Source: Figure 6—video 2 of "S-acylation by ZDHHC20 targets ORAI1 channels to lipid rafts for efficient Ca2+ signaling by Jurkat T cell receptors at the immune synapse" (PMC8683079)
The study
The authors ask whether S-acylation, the reversible attachment of a fatty acid to a cysteine, affects the plasma membrane channel ORAI1, and what this means for T cells contacting antigen-presenting cells at the immune synapse.

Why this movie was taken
It is one of a pair comparing normal and mutant channel. Jurkat T cells lacking their own ORAI1 were made to express ORAI1-YFP (green) with cysteine 143, a candidate acylation site, changed to alanine (C143A). They were added 1:1 to Raji cells pulsed with the superantigen SEE and labelled with the membrane stain CellMask Deep Red (magenta), on fibronectin-coated glass at 37 °C. Live fluorescence, single two-colour panel; stacks taken every 30 s; printed clock runs from 00:00 to 25:00 min. No scale bar. The genotype comes from the caption; no label in the frames confirms it.

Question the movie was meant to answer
Where is the mutant ORAI1-YFP in Jurkat cells touching Raji cells, relative to the contact, and does its distribution change over time?

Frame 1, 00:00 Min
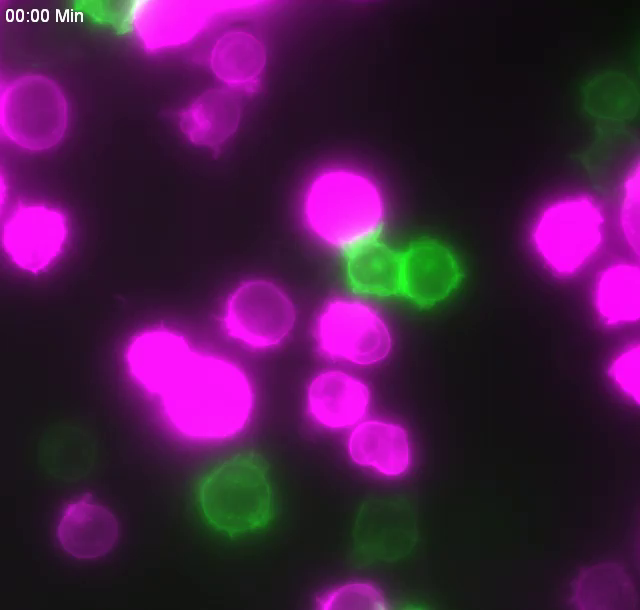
A T cell that recognises an antigen-presenting cell flattens against it and builds an immune synapse. Here, SEE should do the bridging by tying MHC class II on the Raji B cell to the T cell receptor on the Jurkat cell. Receptor signalling normally makes IP3, which empties the ER calcium store; STIM1 senses the loss and opens ORAI1 in the plasma membrane, and the calcium entering drives NFAT-dependent activation. In other work, ORAI1 and STIM1 gather at the synapse (PMC8583858). S-acylation could help by steering the channel into particular membrane domains, and C143A removes the candidate site, so the test is whether the mutant channel still collects at the contact.

The mutant does reach the cell surface: ORAI1-YFP outlines the Jurkat cells, including small protrusions on an isolated one, with some signal inside, including a spot that is probably a secretory or endosomal pool. One Jurkat cell already meets a heavily stained Raji cell along a broad face, so contact began before the clock. ORAI1-YFP there is only about 1.2 times as bright as on the same cell's free edge, and frilled membrane could supply that. Heavily stained Raji cells away from Jurkat cells add no detectable YFP signal, so CellMask does not inflate the reading. The Jurkat's border with a neighbouring Jurkat cell is at least as bright, because two labelled membranes add together there.

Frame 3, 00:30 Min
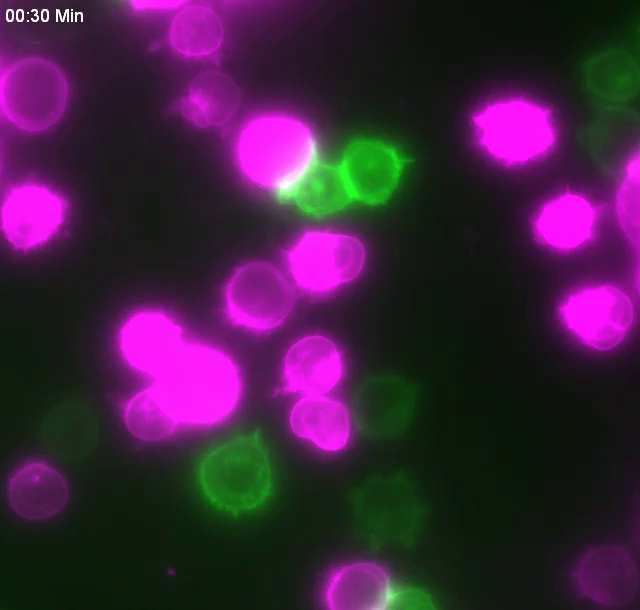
The Jurkat–Raji conjugate is holding together mechanically, and its contact appears to be growing. Within 30 s, the Raji cell and both Jurkat cells shift and turn together, keeping nearly the same arrangement. The cells are probably only loosely held by the fibronectin, so this looks more like passive drift than crawling, and surviving it suggests real adhesion. In T cells generally, receptor signalling and LFA-1 drive actin-based spreading. The Jurkat edge now seems to follow a longer arc of the Raji surface, with a thin flap at one end.

Mutant ORAI1-YFP lies along this face at about 1.2 times the brightness of the free edge, as at 00:00, and the flap adds membrane there, so recruitment is not yet shown. The channel also remains strong at the Jurkat–Jurkat border, with no clear depletion there. The internal spot looks brighter and perhaps nearer the synapse; vesicle polarisation is possible, but so is a focus change. A second Jurkat–Raji pair, now more in view, also has YFP at its contact.

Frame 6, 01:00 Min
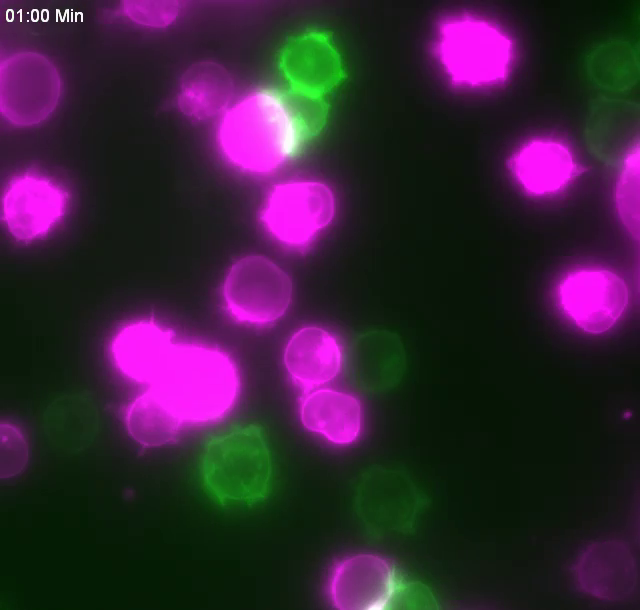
The Jurkat cell is probably spreading and flattening further onto its Raji partner as the synapse matures. The trio swings through roughly 60° without rearranging, which again implies firm adhesion; nearby unattached Raji cells also shift, so flow or drift remains the likelier driver. The contacting Jurkat now looks like a cap pressed on the Raji cell, its body sits closer, and the overlap forms a longer, wider crescent. Actin-driven spreading would produce this, but rolling could also tilt the interface so that the two cells overlap in projection.

Mutant ORAI1-YFP is now strongest in two patches at the ends of this face, about 1.5 times the cell's free edge, which has dimmed. That is compatible with modest accumulation at the rim of the contact, though tilt and ruffled membrane still confound it. The Jurkat–Jurkat border keeps its signal, so the channel has not drained from there. The internal spot is no longer distinct, leaving vesicle polarisation unsupported. The second pair's contact also brightens, while an isolated Jurkat keeps remodelling its surface protrusions without a Raji partner.

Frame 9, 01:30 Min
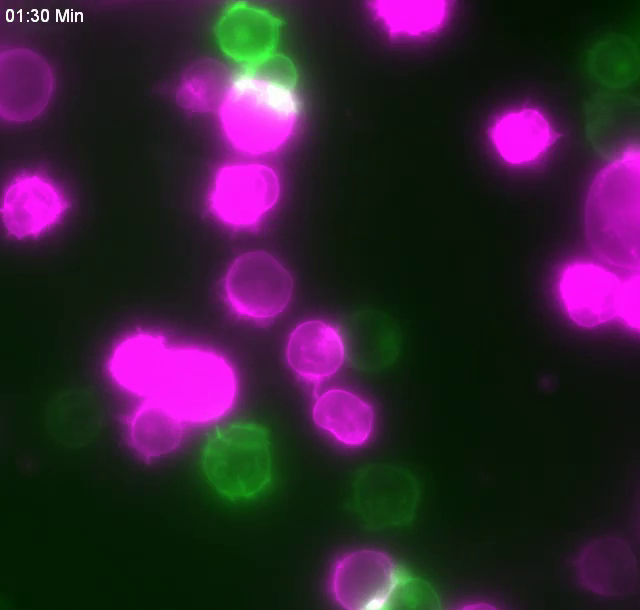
The main synapse is gathering mutant channel as its Jurkat cell flattens onto the Raji partner. The trio turns about another 45° almost as a rigid unit, so the adhesion is holding through the drift. Less of the contacting Jurkat's body now stands clear of the Raji cell, and the overlap reaches past that body toward the second Jurkat. A spreading lamella from the first cell could account for this, but so could a tilt that stacks the cells in depth.

Mutant ORAI1-YFP lies in two strong patches along this contact, at least 1.7 times as bright as the cell's free edge. That edge has dimmed by about a quarter since 00:00–00:30, while the second Jurkat's outline has not, so bleaching cannot explain the shift. This supports accumulation without C143, although ruffled or tilted membrane could add to it. The Jurkat–Jurkat border remains labelled but is less dominant, which could reflect redistribution or simply the new orientation.

A faint Jurkat has drifted up to a small Raji cell and points a thin labelled process at it, with no channel accumulation yet. The second pair's contact is steady. The unpaired Jurkat below the Raji cluster forms a curved, probably actin-driven ruffle on its Raji-facing side, without clear contact.

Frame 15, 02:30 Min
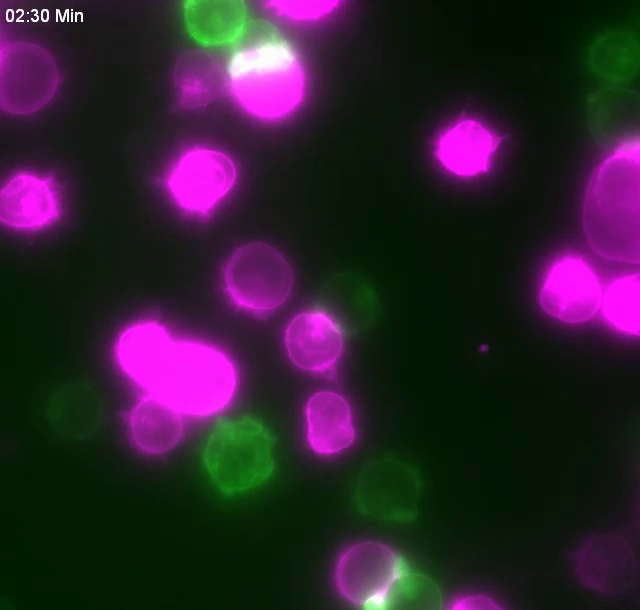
The main synapse now looks like one broad contact, with the first Jurkat cell draped over one pole of its Raji partner. The two ORAI1-YFP patches have become a nearly continuous band across the Raji cell, mostly by 02:00, while the Jurkat body beyond it stays dim, at about half the band's brightness or less. The second Jurkat sits to one side, so the first alone could supply the band. Lateral spreading of membrane and channel would explain this, but the trio also turned, so a tilted disc-like contact is equally plausible.

In the second pair, mutant channel is brighter at its contact, especially at both ends, than around the visible free Jurkat membrane. This supports local accumulation without C143, though folded or doubled membrane could contribute.

A new synapse is starting in view: the faint Jurkat touches the small Raji cell, first with a thin process, and by 02:30 its channel gathers into two spots at the contact, about 1.6 times as bright as its rear, where at 01:30 there was no difference. Such speed suggests channel already in the plasma membrane moving in or being trapped there, though layered membrane could contribute. The unpaired Jurkat loses its curved ruffle and becomes angular, so that protrusion had not secured a partner.

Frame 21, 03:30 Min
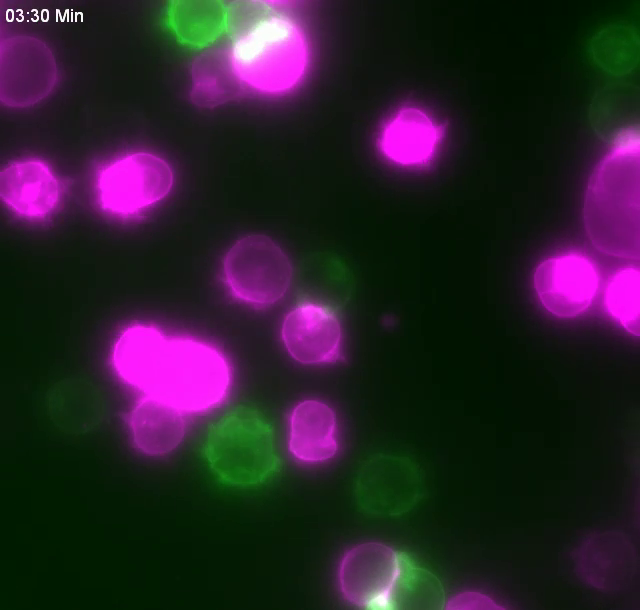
The main synapse is holding its mutant channel at the contact as the conjugate moves. The trio turns by roughly 30–40°, and the ORAI1-YFP band turns with the Jurkat–Raji interface, from lying across the Raji pole to running obliquely, while the Jurkat body behind it stays dim. This ties the signal to the contact. The band does not clearly lengthen, so spreading may be slowing. The second pair keeps its channel-rich contact, again strongest at one end, with little change.

The faint Jurkat's young synapse is holding: its two channel spots stay on the face touching the small Raji cell, about 1.5 times its rear, while the cell settles closer. At the field edge, another Jurkat lying against a very large, palely stained Raji cell now shows brighter channel where they meet, as it did not at 02:00. The unpaired Jurkat carries short protrusions all around its edge, without a stable polarity, and its channel follows them.

Two unpaired Raji cells slide the same way, probably carried by flow. One exposes a smooth, weakly stained bulge, perhaps a bleb where membrane has detached from the actin cortex, though rolling could be revealing it.

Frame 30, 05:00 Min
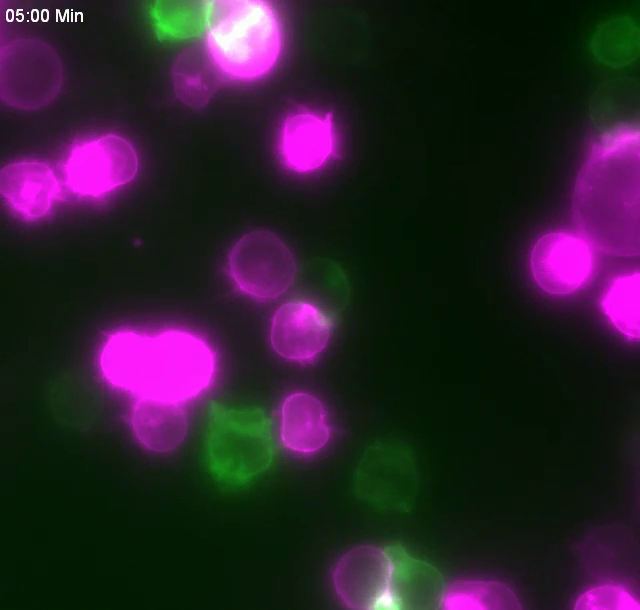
The main synapse keeps mutant ORAI1-YFP, but the channel now extends beyond the compact band. From about 04:30 the bright oblique band persists, and uneven, branching patches spread from it further across the Raji face. Actin-driven spreading, or ruffling of the Jurkat membrane, could redistribute the channel this way. A more face-on tilt or a focus change would look similar, so this is neither clear growth nor loss.

The second pair still holds its brightest channel signal at one end of the contact, while the free Jurkat membrane stays dim. This supports persistent local enrichment without C143, though folded membrane remains possible.

Where the faint Jurkat meets the small Raji cell, one of its two channel spots now dominates, at more than twice the rear's brightness, and it shifts around the Raji cell with the interface, confirming that the accumulation belongs to the contact.

The unpaired Jurkat becomes squarish between 04:30 and 05:00, with folds and a corner projecting toward the Raji cluster. This is probably renewed actin-driven ruffling, but no contact is clear.

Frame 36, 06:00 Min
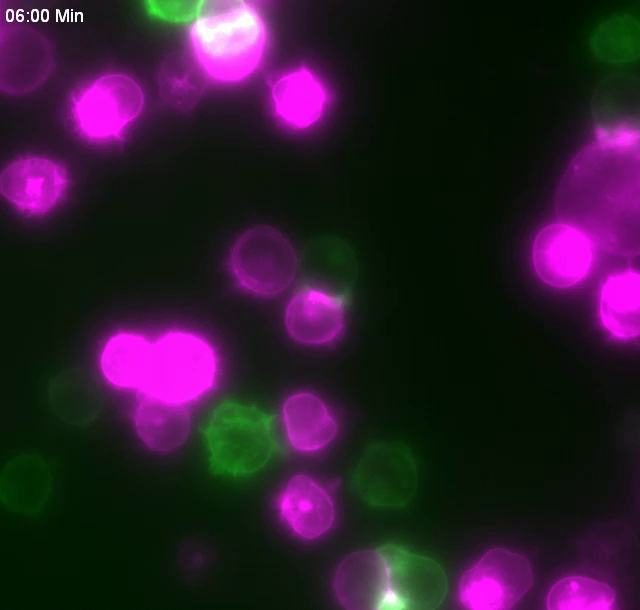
The main synapse keeps its band of mutant ORAI1-YFP, and the patchy skirt beyond it is still there at 06:00, with dim gaps between bright strands on the Raji face. The channel therefore has not drawn back into one strip, and its spread has lasted well over a minute. Ruffled or perforated Jurkat membrane lying over the Raji cell would explain it, as would a more face-on view of the contact as the conjugate drifts partly out of the field.

The second pair hardly changes. ORAI1-YFP still peaks at one end of its contact while the free Jurkat membrane is a thin, dim outline, so the C143A channel can stay locally concentrated for minutes, though folded membrane is not excluded.

The small Raji cell shifts around the faint Jurkat, but their channel-bright shared border moves with them, consistent with adhesion. By contrast, two touching Raji cells drift apart, showing that casual contacts can separate here.

The unpaired Jurkat loses its square folds and becomes rounder, with short spikes all around, still without a stable front.

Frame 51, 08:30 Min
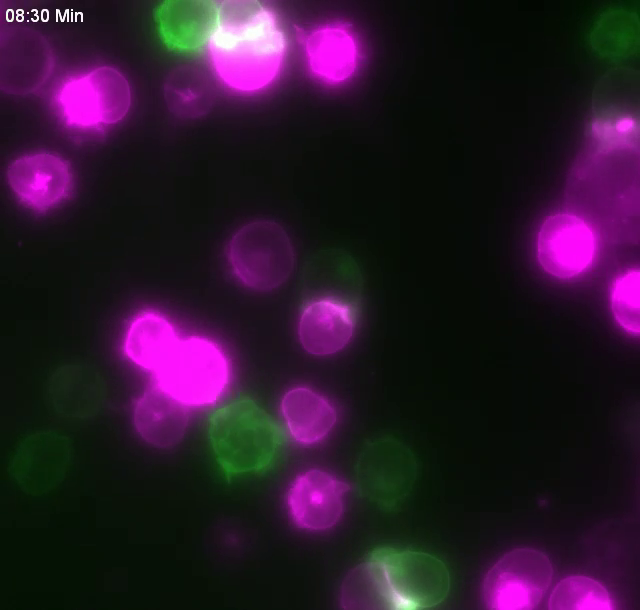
The main synapse draws its scattered channel back into a band: the patches seen on the Raji face at 06:00 are mostly gone by 07:00, leaving a thick strip at the contact with a small ruffle at one end that is lumpy at 08:30. The earlier spread was thus temporary, whether from ruffling or from a tilted view as the conjugate drifts. Drift also brings the second Jurkat into fuller view, beside the first and at the edge of the band.

In the second pair, channel signal still peaks at one end of the contact, while at the opposite end a thin Jurkat flap now reaches over the Raji cell. This is probably actin-driven spreading, though folding or tilt could add signal. In the faint pair, the channel spots merge into a band along the shared face, about twice as bright as the Jurkat's rear, so this synapse is consolidating.

The unpaired Jurkat loses most of its spikes, becoming angular with a point facing away from the Raji cluster. Meanwhile, the cluster swings down until its largest cell seems to touch the Jurkat from about 07:30. No YFP gathers there yet, so this could be a chance encounter, an early synapse, or mere overlap in projection.

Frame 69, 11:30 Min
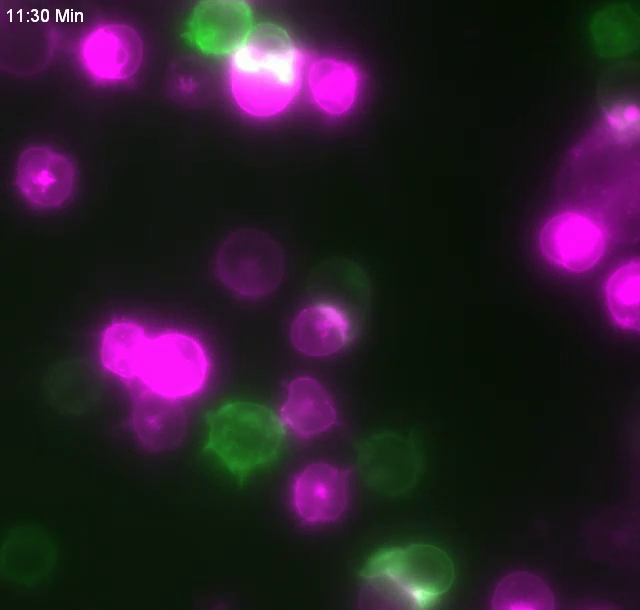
The second pair's Jurkat cell is spreading over its Raji partner: the thin flap seen at 08:30 widens, mostly after 09:30, into a broad, pointed lamella rich in mutant ORAI1-YFP. This is probably actin-driven, and its progressive growth makes a passive fold less likely. The channel also stays bright at the opposite end of the contact while the rounded free membrane remains dim. Channel lacking C143 can therefore enter spreading contact membrane, although ruffled, layered membrane could supply some of the brightness.

The main synapse retains its lumpy band as the conjugate drifts, without clear further gathering. In the faint pair, the channel narrows into a sharp line along the interface and rises to about 2.5 times the rear, as the rear dims slightly. The Jurkat at the field edge also strengthens its patch against the large Raji cell, to nearly three times its rear. Two contacts begun during the movie are thus still accumulating mutant channel.

The unpaired Jurkat separates from the largest Raji cell in the cluster and regrows spikes, so that encounter did not hold. It now touches, or nearly touches, another Raji cell, with channel there no brighter than on its far side, so proximity alone has not concentrated it.

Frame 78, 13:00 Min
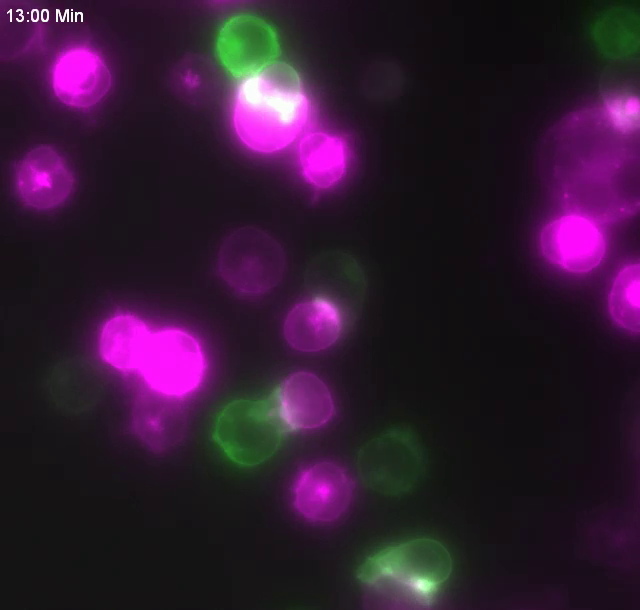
The previously unpaired Jurkat cell is now engaging the Raji cell beside it, probably building a new synapse. A small YFP-labelled bridge appears at their border by 12:00, extends by 12:30 and by 13:00 has widened into a fan along the Raji face, while the Jurkat body loses its spikes and becomes smooth and round. Such polarisation fits receptor- and integrin-triggered actin growth at the contact, with the cortex elsewhere relaxing. The Raji cell also rounds up.

Mutant ORAI1-YFP enters the fan early, but is only about 1.1 times as bright there as along the free edge, so this shows delivery with spreading membrane, not yet enrichment. The faint pair and the pair at the field edge, whose contacts are about ten minutes old, hold roughly three times as much signal at the contact as at the rear.

The main synapse keeps its channel in two joined lobes as the conjugate drifts. The second pair's lamella narrows and becomes lumpier, suggesting ruffling or partial retraction, while the opposite end of its contact stays brightest.

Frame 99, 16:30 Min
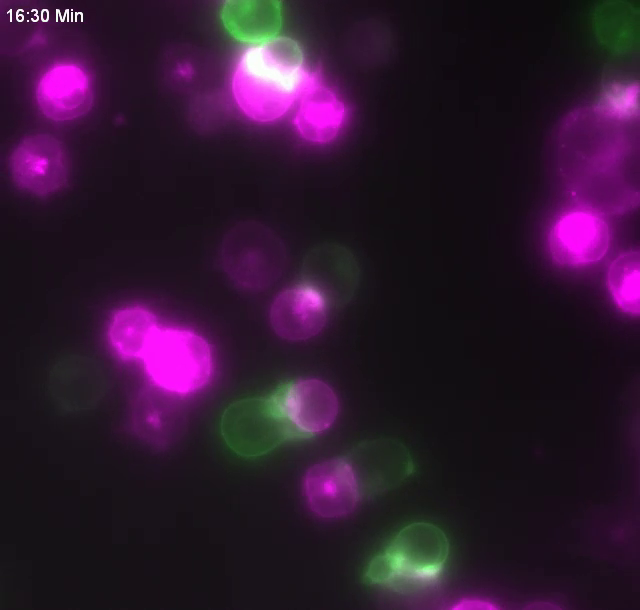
The newest synapse is maturing: its Jurkat cell now grips the Raji cell along a wider face, with YFP-rich membrane reaching around both sides by 16:30. Mutant ORAI1-YFP becomes brighter in the upper fan while the rounded rear thins to a dim outline. At 13:00 I saw delivery without enrichment; this shift now suggests accumulation without C143. Bleaching or a focus change could dim the rear but would not by itself explain the contrast, though folded, layered membrane could.

A dimmer, previously separate Jurkat cell also captures a Raji neighbour. It extends a thin process by about 14:00, its membrane appears on the Raji edge by 15:30, and by 16:30 the two share a broad face, with a small YFP-bright tip at the Jurkat rear, perhaps a uropod. Actin-driven spreading is likely; channel enrichment at this contact is not evident.

The second pair's lamella rounds into a lobe joined by a bright neck, probably by retraction, while its contact stays channel-rich. The main synapse keeps its band.

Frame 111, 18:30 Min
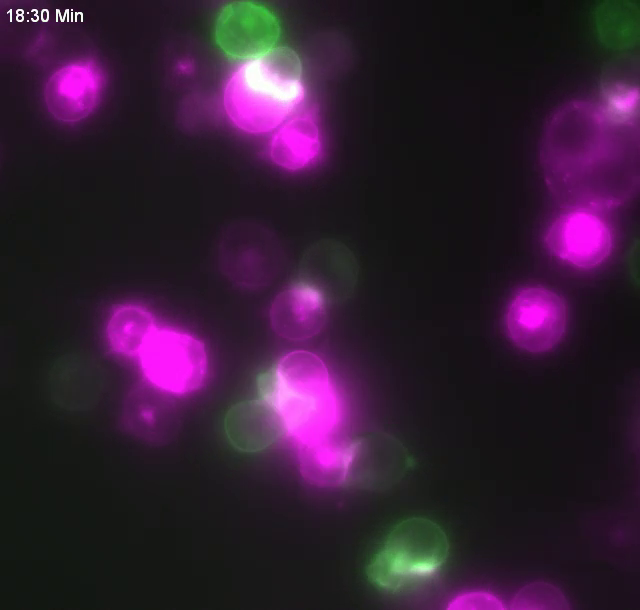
The newest synapse is keeping its grip while its Jurkat cell remodels the membrane that holds the Raji partner. Up to 17:30 a YFP-rich collar embraces that Raji cell; by 18:00 its upper part is lumpy, and by 18:30 it is broader and folded, still joined to the rounder, dimmer Jurkat body. Actin-driven ruffling or partial retraction would explain this, as in the second pair. Between 18:00 and 18:30 a heavily stained Raji cell appears over the contact, too abruptly for growth, so it probably settled or drifted in. Mutant ORAI1-YFP remains concentrated in the collar beneath it, so the arrival has not dispersed the channel, although it may have pushed the cells or changed the focus.

The dimmer Jurkat holds its Raji partner and its rear tip, suggesting stable polarity, and a channel-bright line is now appearing along its contact.

The second pair's lobe broadens again into folded membrane, while mutant ORAI1-YFP stays brightest along the contact, so the lobe is reshaped without the synapse losing its channel. The main synapse likewise keeps a compact band.

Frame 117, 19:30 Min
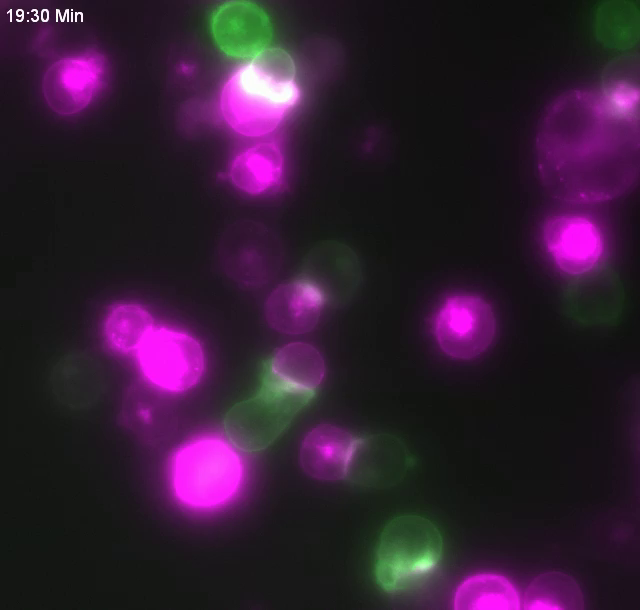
The newest synapse has held through a collision, and its Jurkat cell is now clearly polarised toward its Raji partner. The heavily stained Raji cell leaves the contact by 19:00, passes the Jurkat's rounded rear and moves further off by 19:30, probably carried by flow. The Jurkat is one elongated cell, flaring into a YFP-rich collar against a flat Raji face. Mutant ORAI1-YFP is about twice as bright there as around the rear, supporting accumulation without C143, though folded membrane could still add signal. The departing Raji cell carries a diffuse YFP-channel patch that isolated heavily stained cells lacked; captured Jurkat membrane, an underlying cell or autofluorescence could explain it.

The dimmer Jurkat keeps its rear tip, and its contact is now a distinct channel line more than twice as bright as its free membrane, so enrichment has reached this synapse too. The main synapse keeps its band while a neighbouring Raji cell separates from its Raji partner, again showing that Jurkat–Raji adhesion outlasts casual contact. The second pair's lobe draws in, probably by retraction, without loss of the channel-rich contact.

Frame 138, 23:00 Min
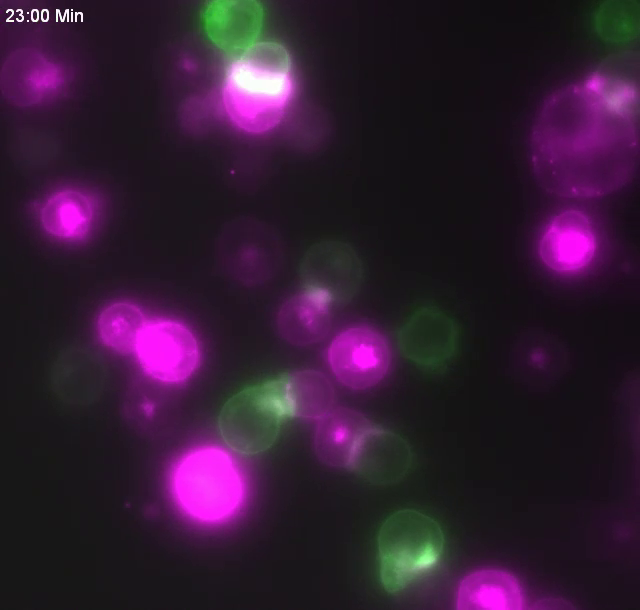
The newest synapse is tightening and reorienting: its Jurkat cell draws the wide collar into a tapered, channel-rich neck while the body rounds up, mostly after 21:00, as the Raji partner swings around it without detaching. Actomyosin contraction after spreading would fit, though rotation also changes the view. Mutant ORAI1-YFP reaches about 2.4 times the rear near the contact; the denser, perhaps folded neck could account for some of that.

An unpaired Jurkat leaves the edge of a Raji cell and drifts across, spiky and then rounder, with its channel all around its outline. It is a useful contrast: concentration is not seen without a stable partner.

The main synapse's lumpy band becomes a smoother, straighter bar, perhaps through rotation. The dimmer Jurkat keeps its contact but loses its rear tip, and its contact line fades to about 1.6 times its rear, weakening the case for stable polarity.

The second pair's lobe and bright band persist. A bar of CellMask-stained membrane lies along the same band, but the Raji body beyond it is now only a faint glow at the field edge. The Jurkat therefore still holds partner membrane there, although whether the Raji cell is intact is unclear.

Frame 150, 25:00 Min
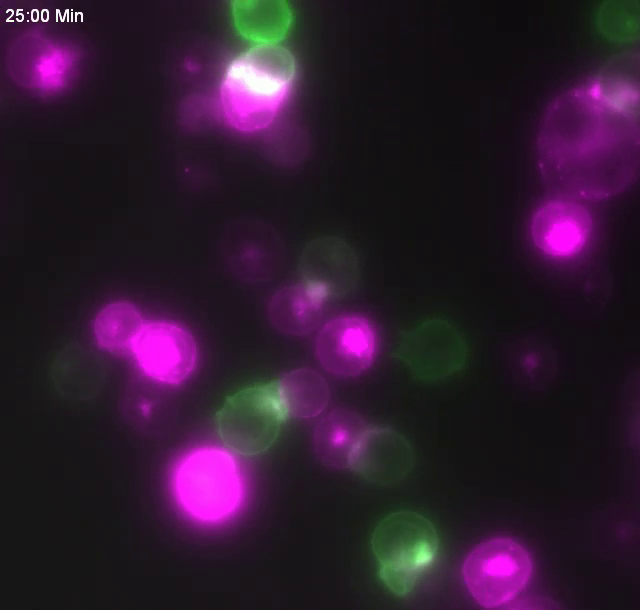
The established contacts are being maintained, with no further build-up of channel. The newest pair's Jurkat cell keeps mutant ORAI1-YFP brightest in its neck and contact side, at about 2.3 times its rear, while its Raji partner shifts slightly. By 25:00 short spikes return on the free membrane, so the cortex there is still active, probably through local actin assembly. The main synapse keeps its band, which turns oblique and lumpy again as the cells tilt. The faint pair also keeps a compact channel patch at its contact, more than twice its rear. The dimmer pair stays attached with only a faint line at its interface, whereas an unattached Raji cell is swept out of view.

The unpaired Jurkat moves away and then back, ending with points facing a Raji cell but no channel patch. The second pair's lobe tapers, while channel and CellMask stay bright together in one patch at the contact, so densely folded membrane is a likely contributor there.

Overall, C143A channel does concentrate at most lasting contacts, to roughly two to three times the rear membrane in the clearest ones, then holds or declines. Membrane folding remains the main confounder; whether recruitment is reduced needs quantification against the normal channel in many cells.

